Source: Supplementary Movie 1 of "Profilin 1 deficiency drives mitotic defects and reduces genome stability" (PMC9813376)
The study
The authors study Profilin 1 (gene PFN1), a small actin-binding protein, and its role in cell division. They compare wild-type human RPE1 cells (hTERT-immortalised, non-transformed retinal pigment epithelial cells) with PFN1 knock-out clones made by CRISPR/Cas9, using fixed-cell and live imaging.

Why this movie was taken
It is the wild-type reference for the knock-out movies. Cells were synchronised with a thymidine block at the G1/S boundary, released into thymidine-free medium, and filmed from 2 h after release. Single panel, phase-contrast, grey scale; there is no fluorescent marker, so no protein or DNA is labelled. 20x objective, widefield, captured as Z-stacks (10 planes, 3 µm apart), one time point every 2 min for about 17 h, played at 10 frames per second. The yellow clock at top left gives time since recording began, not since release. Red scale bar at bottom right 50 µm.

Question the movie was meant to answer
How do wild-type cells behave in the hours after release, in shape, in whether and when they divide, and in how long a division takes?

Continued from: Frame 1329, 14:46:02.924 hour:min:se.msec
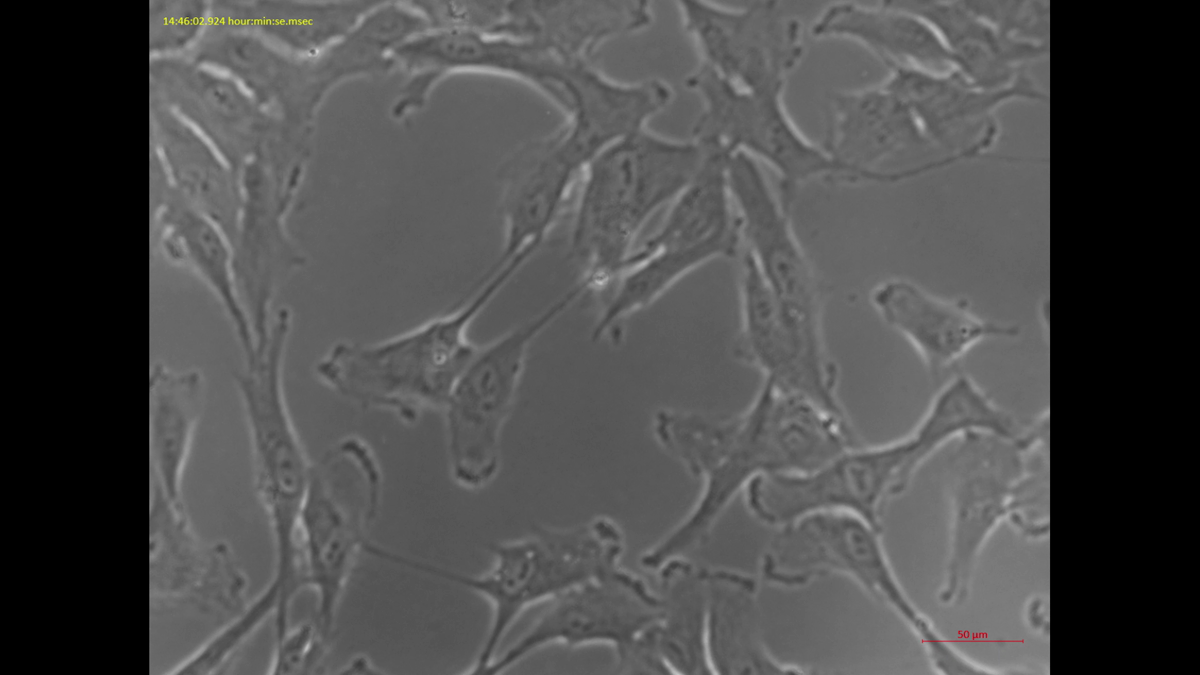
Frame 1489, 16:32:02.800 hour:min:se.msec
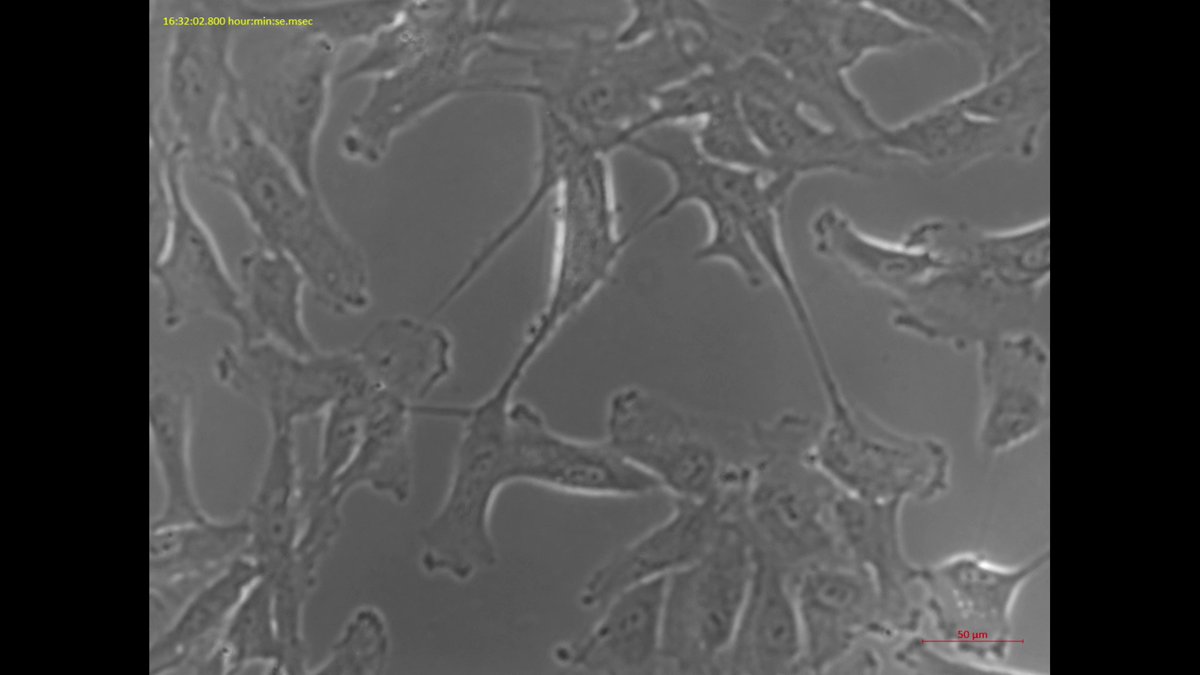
No cell clearly divides in this interval, so the thirteenth cleavage remains the last one seen, now to about 18.5 h after release; 18-minute sampling should catch most rounding-to-respreading sequences. Bright-edged narrowing of the upper central cell by 16 h 32 min, and of a cell at the lower right, could be early rounding or contraction under tension.

Migration rebuilds the contacts. The two side-by-side cells slide apart: the lower spreads a ruffled front over the right-hand cluster, while the upper body stays behind, and by 15 h 56 min the overlap has become a tail that then stretches to about 80-90 µm, as expected when actin-driven spreading outpaces adhesion release. One leading central cell meets the lower left group by about 15 h 38 min. The other crawls some 45 µm further and is met by a cell from the lower group by 16 h 32 min. The lower cluster's rightward bridge instead thins to a thread and is gone by 16 h 14 min, probably through adhesion failure.

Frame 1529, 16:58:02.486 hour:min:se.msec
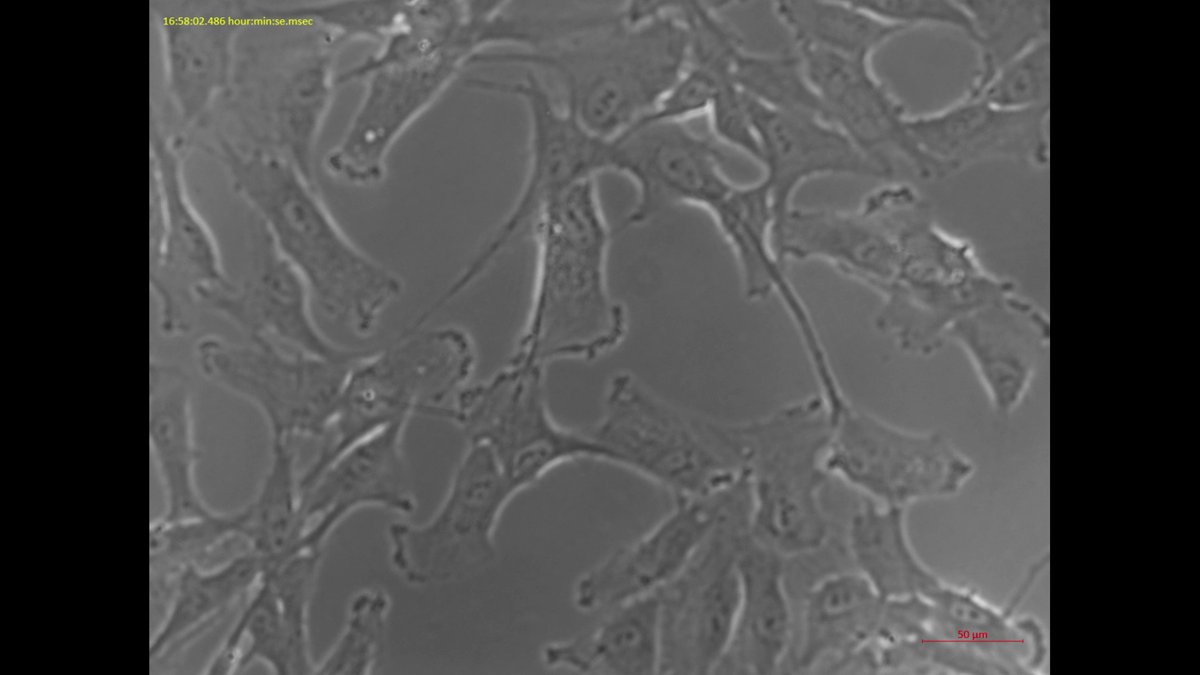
The upper central cell was only contracted under tension, not entering mitosis: after its side link to the right lets go by about 16 h 46 min, it spreads downward and by 16 h 54 min opens a broad ruffled lamella, presumably by actin polymerisation. The bright-edged lower right cell keeps a flat nucleus and spread margin without a furrow, so neither possible rounding I flagged led to division.

Elsewhere, contacts keep being remade. A right-hand cell extends its tip to the upper group by 16 h 58 min, and the lower left group's ruffled front reaches the lower central cell. The cell on the right-hand cluster advances about 10 µm, yet its long tail still holds.

No further division is seen to about 19 h after release. The wild-type reference is thus thirteen observed divisions, plus a probable one at the top edge, scattered rather than synchronous. Those seen from the start cleaved about 14-24 minutes after rounding or thickening began, with daughters that respread and soon migrate. Abscission and DNA content remain unmeasured.

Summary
Wild-type RPE1 cells alternate between two mechanical states. In interphase they are flat and crawl behind ruffled lamellae, presumably built by actin polymerisation, while their rears stretch into tails that detach, snap or recoil. For division they round or thicken, cleave and respread, probably through changes in cortical tension and adhesion. One cell was already cleaving at clock 0; two more cleaved by 28 min and a fourth by 1 h 42 min, all early for cells released from G1/S. After a pause, five cleaved between about 4 h and 6 h 20 min (6-8.3 h after release), perhaps part of the released cohort. Single divisions followed at 8 h 30 min, 10 h 42 min, 12 h 44 min and 13 h 20 min, with a further probable one, mostly cut off by the top edge, near 12 h 30 min. Daughters usually flattened within about 10-26 minutes of cleavage. Migration continued throughout, and by 16 h 58 min the cells covered roughly half the field, up from about a third in the early hours, through division and probably also immigration.

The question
The movie answers this partly. It clearly shows shape: cells flat at 3 h 44 min, a rounding mitotic cell at 6 h 18 min, and a spread population at 16 h 58 min. Thirteen divisions were observed, and none visibly failed to furrow. Their timing was scattered, with a modest cluster 6-8.3 h after release; divisions cut off by the field edge could have been missed. Rounding or thickening to visible cleavage took about 14-24 minutes where both could be seen, a narrow range beside the scattered entry times. Brightening alone was not enough to call mitosis: several cells narrowed or contracted under tension and flattened again undivided (11 h 18 min, 16 h 54 min). Mitotic phases and abscission cannot be timed without DNA or midbody labels, so total division time is unresolved, as are cell-cycle positions. Wild type alone shows nothing about PFN1 dependence.

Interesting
Retained processes often predict the division axis and the direction of daughter spreading (by 28 min, 4 h 06 min and 5 h 36 min). In other human epithelial cells, retraction fibres guide the spindle and daughter respreading (PMC7614879), so they may carry adhesion memory here too. The alignment is fairly certain, the cause is not. Label integrin, tubulin and DNA, then cut one process by laser or use micropatterns.

Sister cells often respread at different times (1 h 48 min, 4 h 50 min, 5 h 36 min, 12 h 52 min). Attachment sometimes favours the earlier sister, but the tenth division does not fit. The lag is clear; its cause could be adhesion or unequal inheritance of cortex. Track paxillin and myosin in sisters, isolated and in contact.

As one cell rounded, the process of about 80 µm linking it to a crawling neighbour thinned midway and parted (12 h 30-36 min); both stubs withdrew and the neighbour's rear then ruffled. Mitotic rounding might thereby free and redirect neighbours. This is one case, possibly coincidence, and similar bridges snapped without mitosis. Score bridge loss around many mitoses, and measure traction while blocking rounding with a ROCK inhibitor.

